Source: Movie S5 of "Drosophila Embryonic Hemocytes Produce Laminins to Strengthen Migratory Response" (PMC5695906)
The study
The authors ask whether migrating embryonic hemocytes (macrophage-like blood cells) use laminin, an extracellular matrix protein, made by themselves or by other tissues. They compare control embryos with embryos lacking the LanB1 laminin gene, and move hemocytes between embryos.

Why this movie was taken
It is the control-into-control transplantation. Hemocytes were sucked from the head mesoderm of a control donor and released into the ventral nerve cord region of a control host, which was left about 3 h to heal and then filmed live by confocal microscopy. Red: mCherry-Moesin (an actin-binding reporter) in donor hemocytes. Green: GFP-Moesin in host hemocytes. Left panel: both channels; right panel: red only. Coloured lines are cell tracks; a colour bar is labelled Time. The printed clock runs from 0:00:00 to 1:28:59; the legend gives 5 min between images, though the file has more distinct frames than that implies. Scale bar 30 µm.

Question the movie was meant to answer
How do transplanted control hemocytes behave in a control host, and do they move, how far and in what directions?

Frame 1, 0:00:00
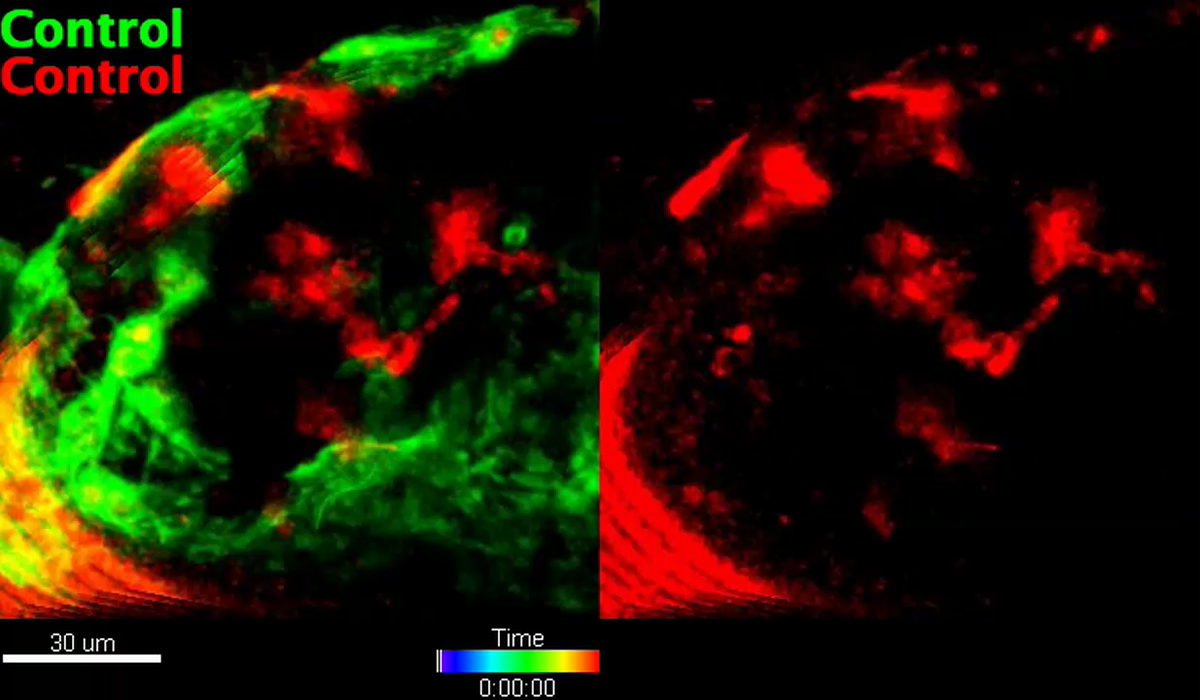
Drosophila embryonic hemocytes are macrophages born in the head mesoderm. They normally disperse along set routes, including the ventral nerve cord, clearing apoptotic cells and depositing basement membrane as they go. In other work, they crawl with actin-rich lamellipodia and need integrin adhesion to matrix. Laminin is one such matrix protein; LanB1 encodes the fly's only laminin β chain, so losing it removes the secreted trimers. Here donor and host can both make laminin, so this transplant sets the baseline: can hemocytes survive the transfer, settle in a host and migrate?

About 3 h after transfer, the donor cells, marked by mCherry-Moesin, are present as several separate cells or small clumps. Some lie against host hemocytes near the embryo margin, and others occupy interior space with little host signal. Several are irregular, with narrow extensions, and one near the centre reaches out a thin, beaded process, suggesting that they are attached and have a working actin cortex. Host hemocytes, marked by GFP-Moesin, are broadly spread with fibrous actin. The striped band at the margin, strong in both channels, is probably autofluorescence rather than cells.

The donor cells' scatter could reflect earlier migration or simply how they were released; one frame cannot show movement.

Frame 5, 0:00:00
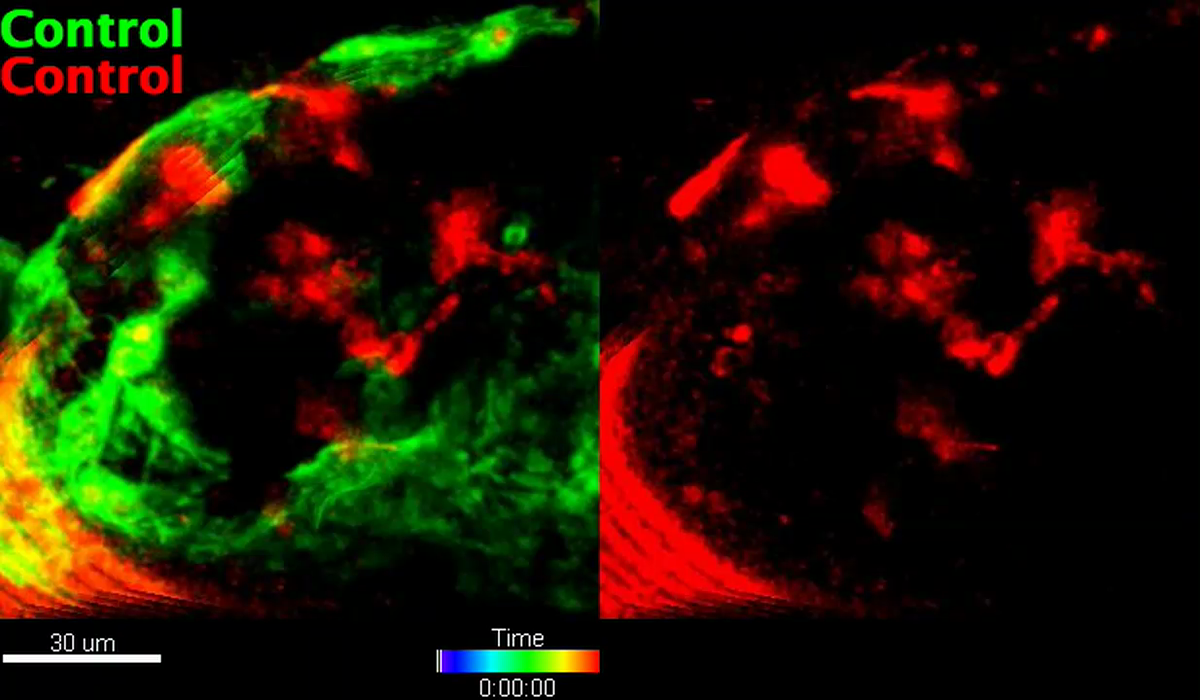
The donor and host hemocytes cannot be judged still or moving here, because the clock stays at 0:00:00 and these frames appear to repeat one time point. Every donor cell keeps its outline, including the thin beaded process near the centre, and the host cells' actin fibres are the same. Live lamellipodia and filopodia normally remodel within a minute or so, so such an exact match fits a held image better than arrested cells.

The starting arrangement therefore stands as the reference: mCherry-Moesin donor cells lie both among host hemocytes at the margin and in the interior, and no tracks have been drawn yet. Whether the extensions are advancing protrusions, trailing tails or debris from the transfer can only be decided once the clock advances.

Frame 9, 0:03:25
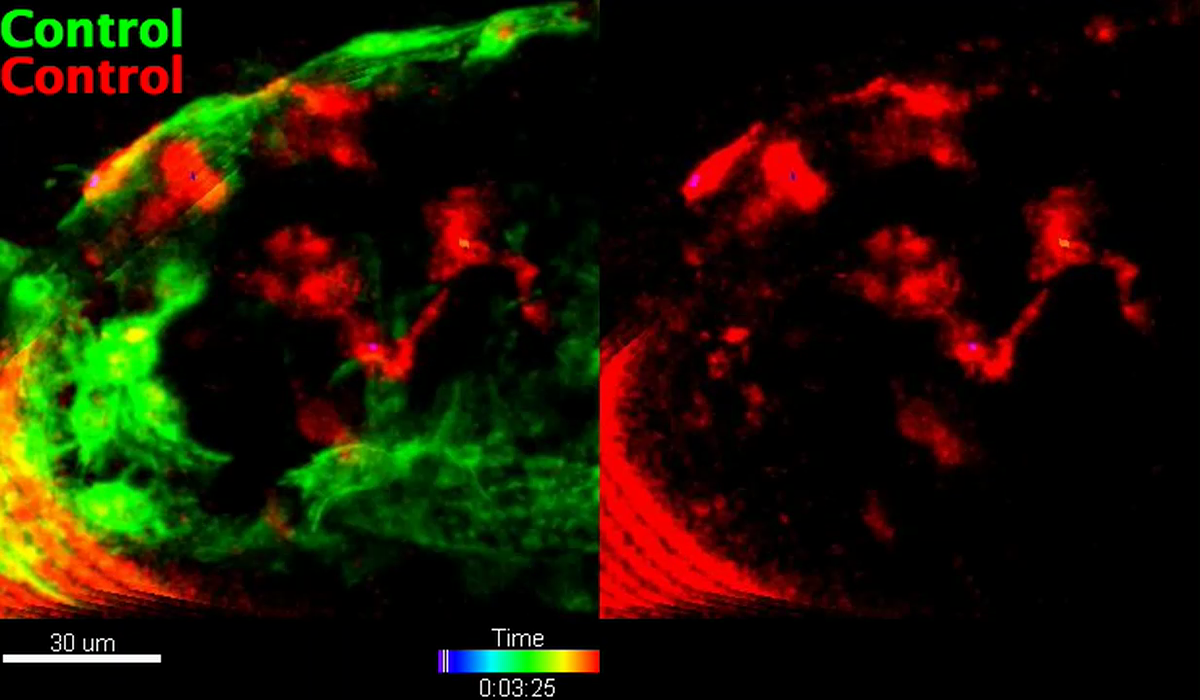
A donor hemocyte at the margin is already moving, while the others remodel actin almost in place. Its mCherry-Moesin body shifts about 4 µm along the embryo edge in 3.4 min: the blunt rear draws forward and the bulk of the signal moves into the tapered end that pointed that way at the start. The cell keeps its length, so this looks like a body flowing into an existing leading process, not simple shortening, though one interval cannot show that the heading will last.

The other tracked donors stay within a micron or two while their edges change; the central cell's beaded process becomes straighter and more continuous toward its donor neighbour. This turnover makes inert debris unlikely for that process.

Host hemocytes remodel at least as much. In the cluster near the margin, thick GFP-Moesin arms give way to a more compact, frilled group, and the host cells' connection along the margin opens into a gap. Protrusions and contacts are probably being withdrawn and rebuilt, although a shift in depth could contribute.

Tracking marks now sit on four donor cells, so displacement can be measured from here.

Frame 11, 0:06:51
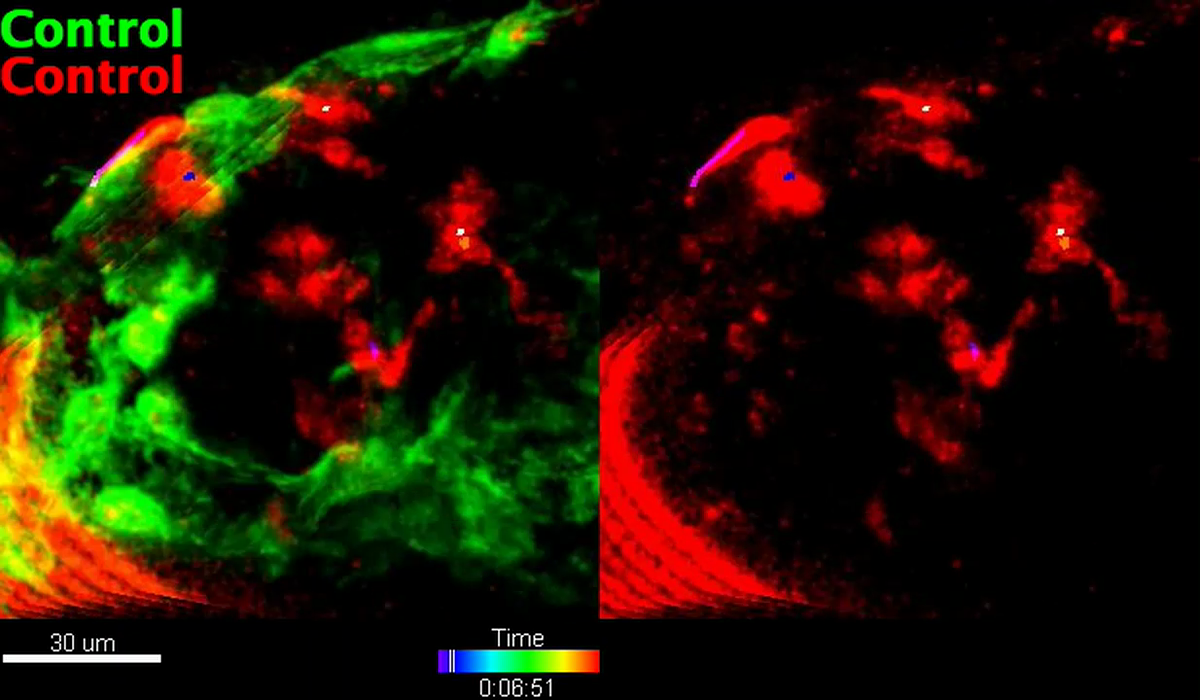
The marginal donor hemocyte now speeds up. Its mCherry-Moesin body shifts a further 8-10 µm along the embryo edge in under four minutes, about 2.5-3 µm/min, leaving a thin tail reaching back toward its old position, and its track runs the same way. This fits forward actin-driven crawling with a still-attached rear, probably on matrix along the margin or beside host cells.

The other tracked donors remain nearly in place while remodelling. The neighbouring cell becomes more compact, and the central cell's process shortens and no longer reaches its donor neighbour, so that apparent link was transient.

Host hemocytes also rearrange: their cluster loosens as two rounded bodies separate, while a GFP-Moesin process now spans the dark interior gap to host cells on the other side. Protrusion extension probably made this contact. Donor motility is therefore uneven so far, with one clear mover among mostly stationary but active cells.

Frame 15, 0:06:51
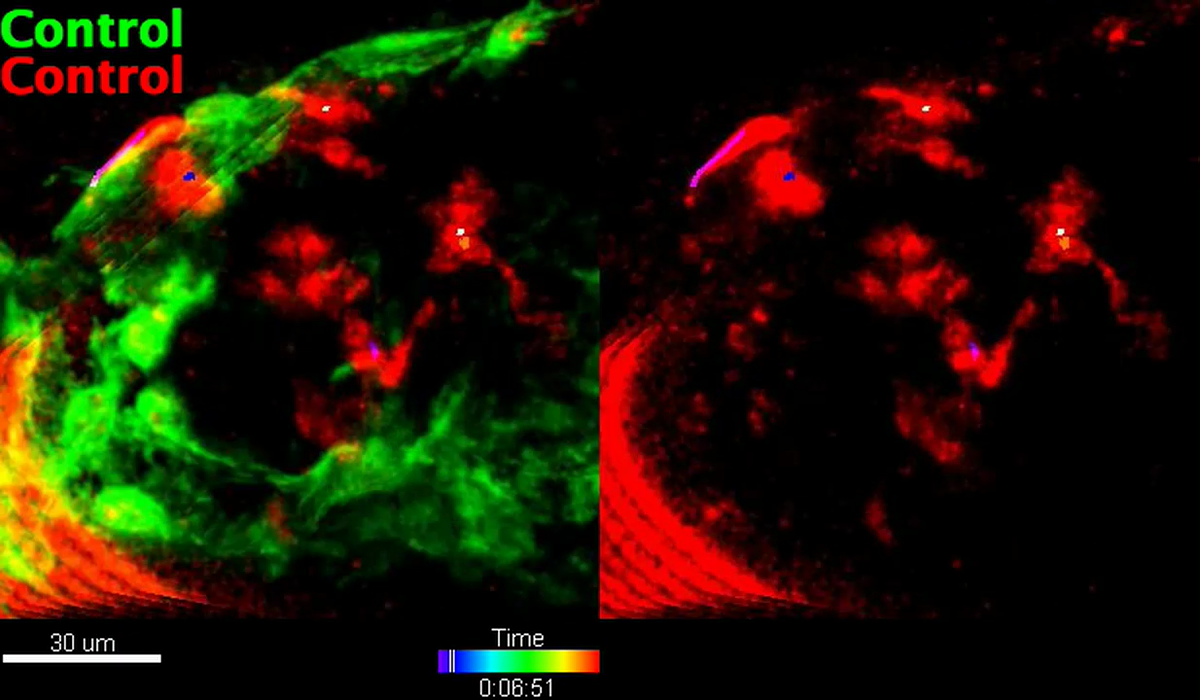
The hemocytes show no new behaviour here, because the clock stays at 0:06:51 and every donor and host outline repeats, down to the central donor's bent process and the host process crossing the former gap. Cells that had just remodelled their actin would not all freeze at once, so this is a held time point rather than a pause in migration. The clock has advanced about 3.4 min per step so far. Lamellipodia that extend and retract within a minute or two would be missed, and only net changes in shape and position are recorded.

The held image makes the marginal donor's polarity clear. Its thin extension lies over ground the body has already left, and the broad mCherry-Moesin end is the one that has advanced, so the extension is a trailing tail and the broad end leads.

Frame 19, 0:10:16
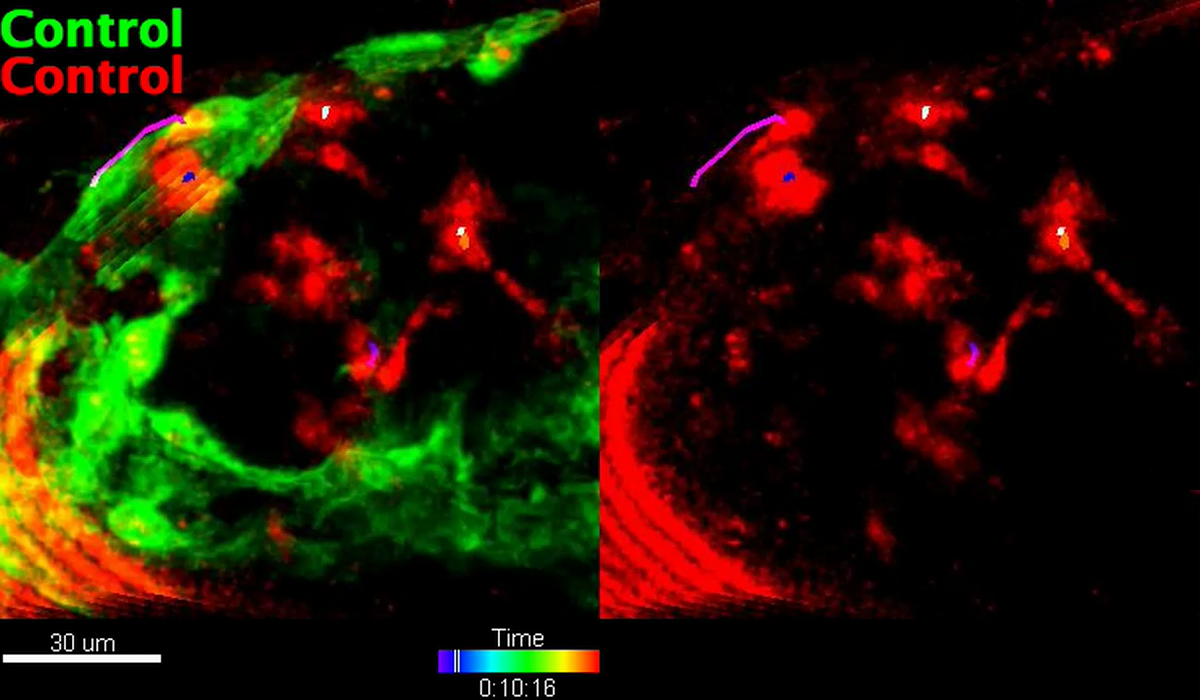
The marginal donor hemocyte has completed a step of migration by pulling in its rear. The thin trailing extension is nearly gone and the mCherry-Moesin body, which has advanced about another 5 µm, is now compact beside the neighbouring donor. Its net displacement is about 20 µm in 10 min, roughly 2 µm/min. Extension followed by rear release probably reflects actin protrusion, then actomyosin contraction and detachment from matrix, though loss of part of the cell from the imaged depth could contribute.

The other tracked donors stay within a few microns, but remain active: the central pair's process lengthens, while another donor's kinked process straightens, perhaps under tension.

Host hemocytes rebuild contacts. The lower of the two separated bodies stretches into the thin GFP-Moesin bridge, making it a thick, continuous band, and the two bodies are now rejoined by dense signal. A protrusion that first spanned the gap has thus been followed by spreading of the cell body.

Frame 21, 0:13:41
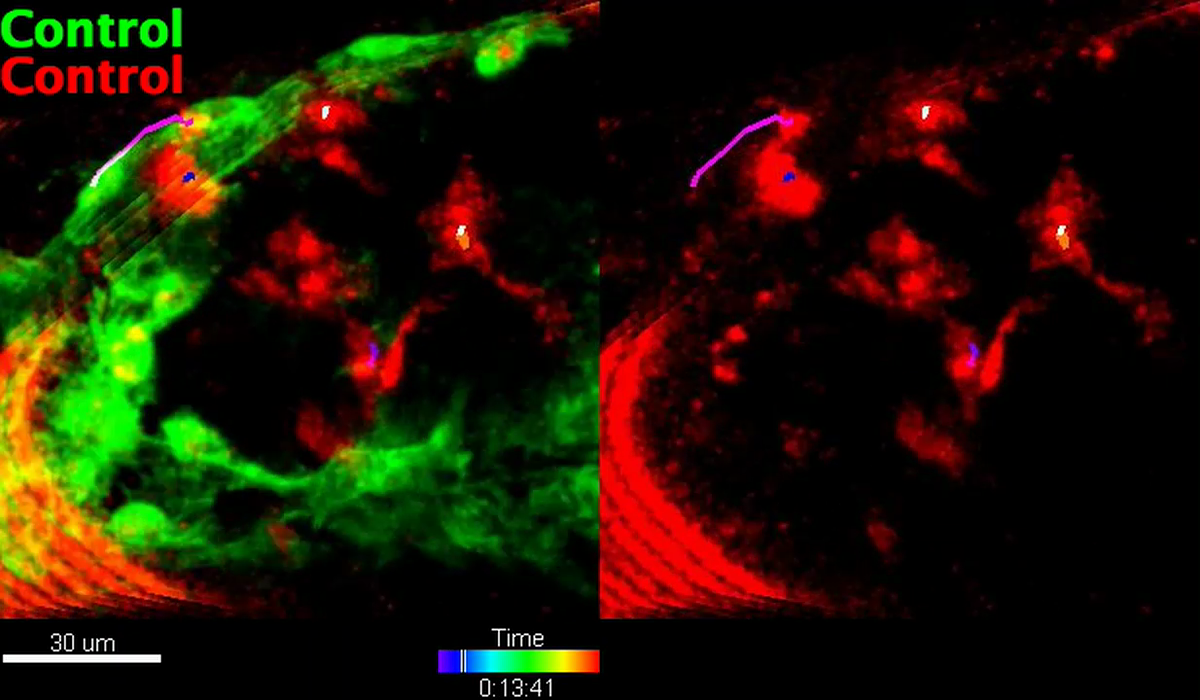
The marginal donor hemocyte has stopped advancing after its step: its track lengthens by only a micron or two, and its mCherry-Moesin body becomes smaller against the neighbouring donor. It may be pausing on contact, as embryonic hemocytes can do when they meet each other, but one pause cannot establish that. The other tracked donors stay put while reshaping: the central cell's long process bends and thickens, and the lower pair's upward process shortens.

Host hemocytes change most. The dense link between the two rejoined bodies opens again, leaving a fine thread, so that contact lasted only minutes. The lower body rounds up but keeps its long tail along the band, suggesting local detachment and contraction. Above the cluster, GFP-Moesin-rich host cells now fill a dark space, probably by spreading.

One host cell contains round spots that also carry red signal. These may be phagosomes holding donor debris, though overlapping donor fragments or autofluorescence are possible.

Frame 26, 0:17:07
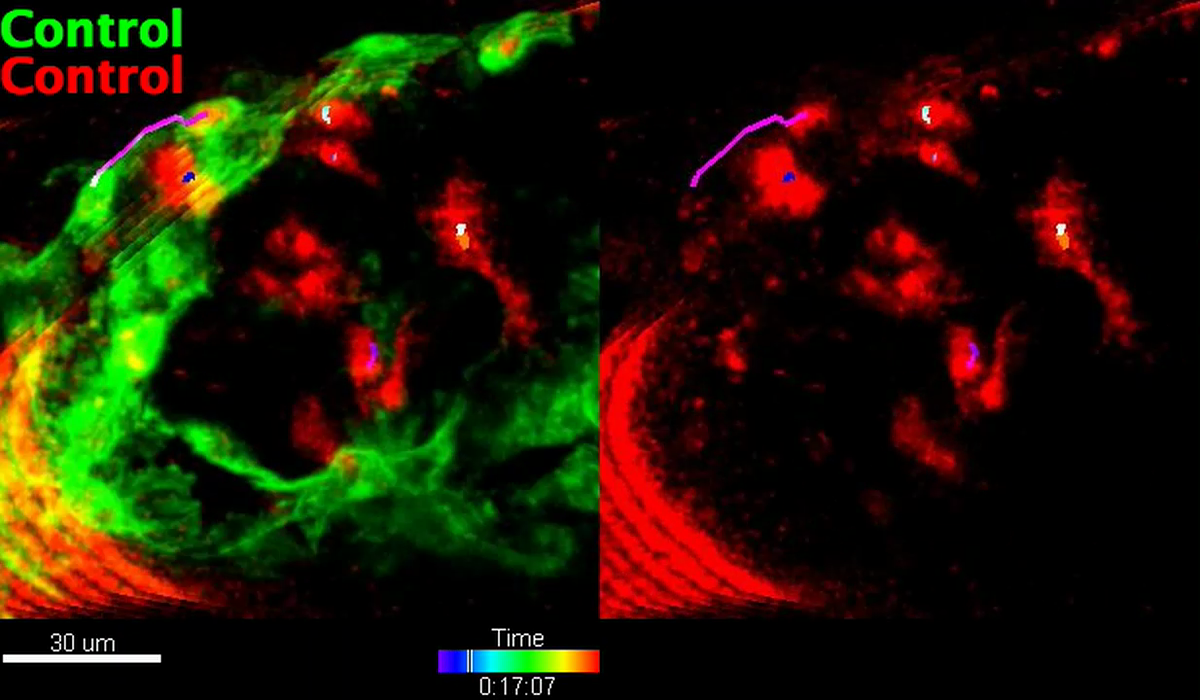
The marginal donor hemocyte resumes migration after its pause. It advances another 3-4 µm along the margin, roughly 1 µm/min, and its mCherry-Moesin body elongates and separates from the neighbouring donor. Contact therefore neither held it nor turned it back, which weakens the idea of a lasting contact-induced stop. Its steady heading suggests guidance along the host-lined margin, by matrix or by confinement. The other tracked donors barely move. The central cell's process swings and thickens, and in the lower pair the upward process thins as its cell's signal shifts toward the host band, perhaps by retraction.

Host hemocytes switch from rounded to spread shapes. The tailed body flattens into a spindle along its band, and where a rounded cell lay below, a frilled GFP-Moesin sheet now appears, probably a re-spreading lamella, though a change in depth could contribute. Host cells beneath the lower donors extend spiky protrusions toward them. Donor-derived signal persists inside the marginal host cell, consistent with engulfed material but not proof.

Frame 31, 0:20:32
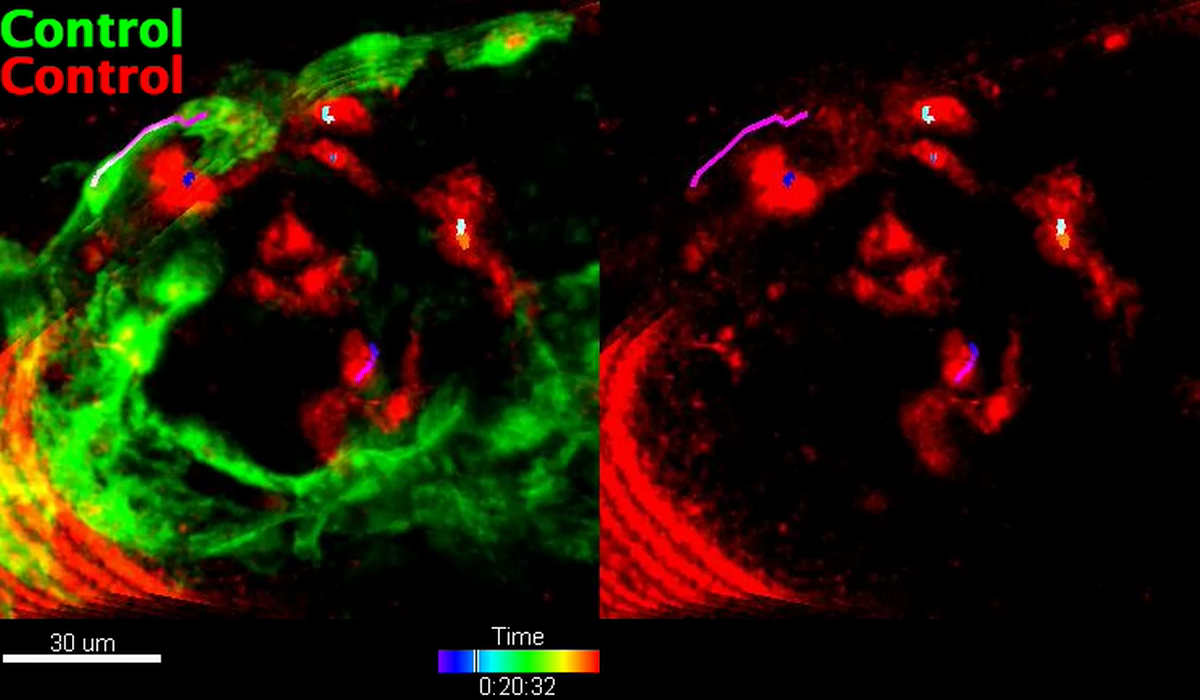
The marginal donor hemocyte can no longer be followed: its track does not lengthen, and the compact mCherry-Moesin body at its end has given way to faint, net-like signal around a dark centre among the host cells. This fits a cell that has flattened into a thin sheet, though it may have crawled out of the imaged depth; engulfment is possible, but no death is visible. The signal runs into a broad process along the inner edge of the host band, which appears to come from the donor neighbour, so a previously stationary cell may be polarising.

In the lower group, the tracked donor rounds up and its track gains about 4 µm toward the lower donor. Its partner separates and reaches a thin process to that same donor, trading one contact for another.

Host hemocytes withdraw the spiky protrusions beneath these cells and open a gap along the margin, while one extends a lobe into the interior. The donor spots persist inside the marginal host cell; a thin line crossing them at this time point alone gives no sign of a branched cell.

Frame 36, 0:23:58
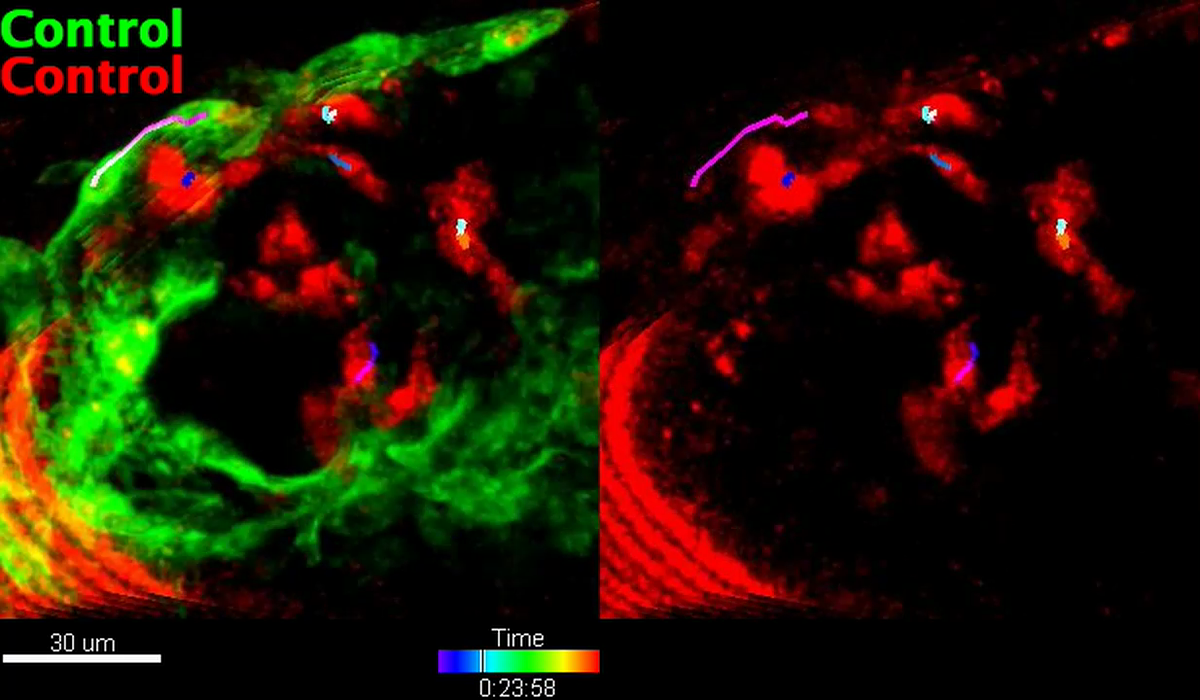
A second donor hemocyte now starts to move: the small tracked cell just inside the margin, nearly still until now, shifts about 4 µm inward and away from the marginal donors, its mCherry-Moesin body stretched along the same line. The broad process beside the large marginal donor thickens into a lobe while that donor's body stays put, so protrusion has not yet become translocation. Nearby host hemocytes pull back a frilled sheet, and donor signal reappears as a slender body at the end of the stalled marginal track. The first mover probably spread or changed depth, making engulfment less likely.

In the lower group, the thin process between donors is lost and the partner's upward process shortens and thickens, probably by retraction.

The rounded host cell facing the interior draws out into a pointed GFP-Moesin protrusion toward the central donors, without reaching them. Donor signal in the marginal host cell is still rounded spots, so engulfed material remains plausible, as does a separate fragment.

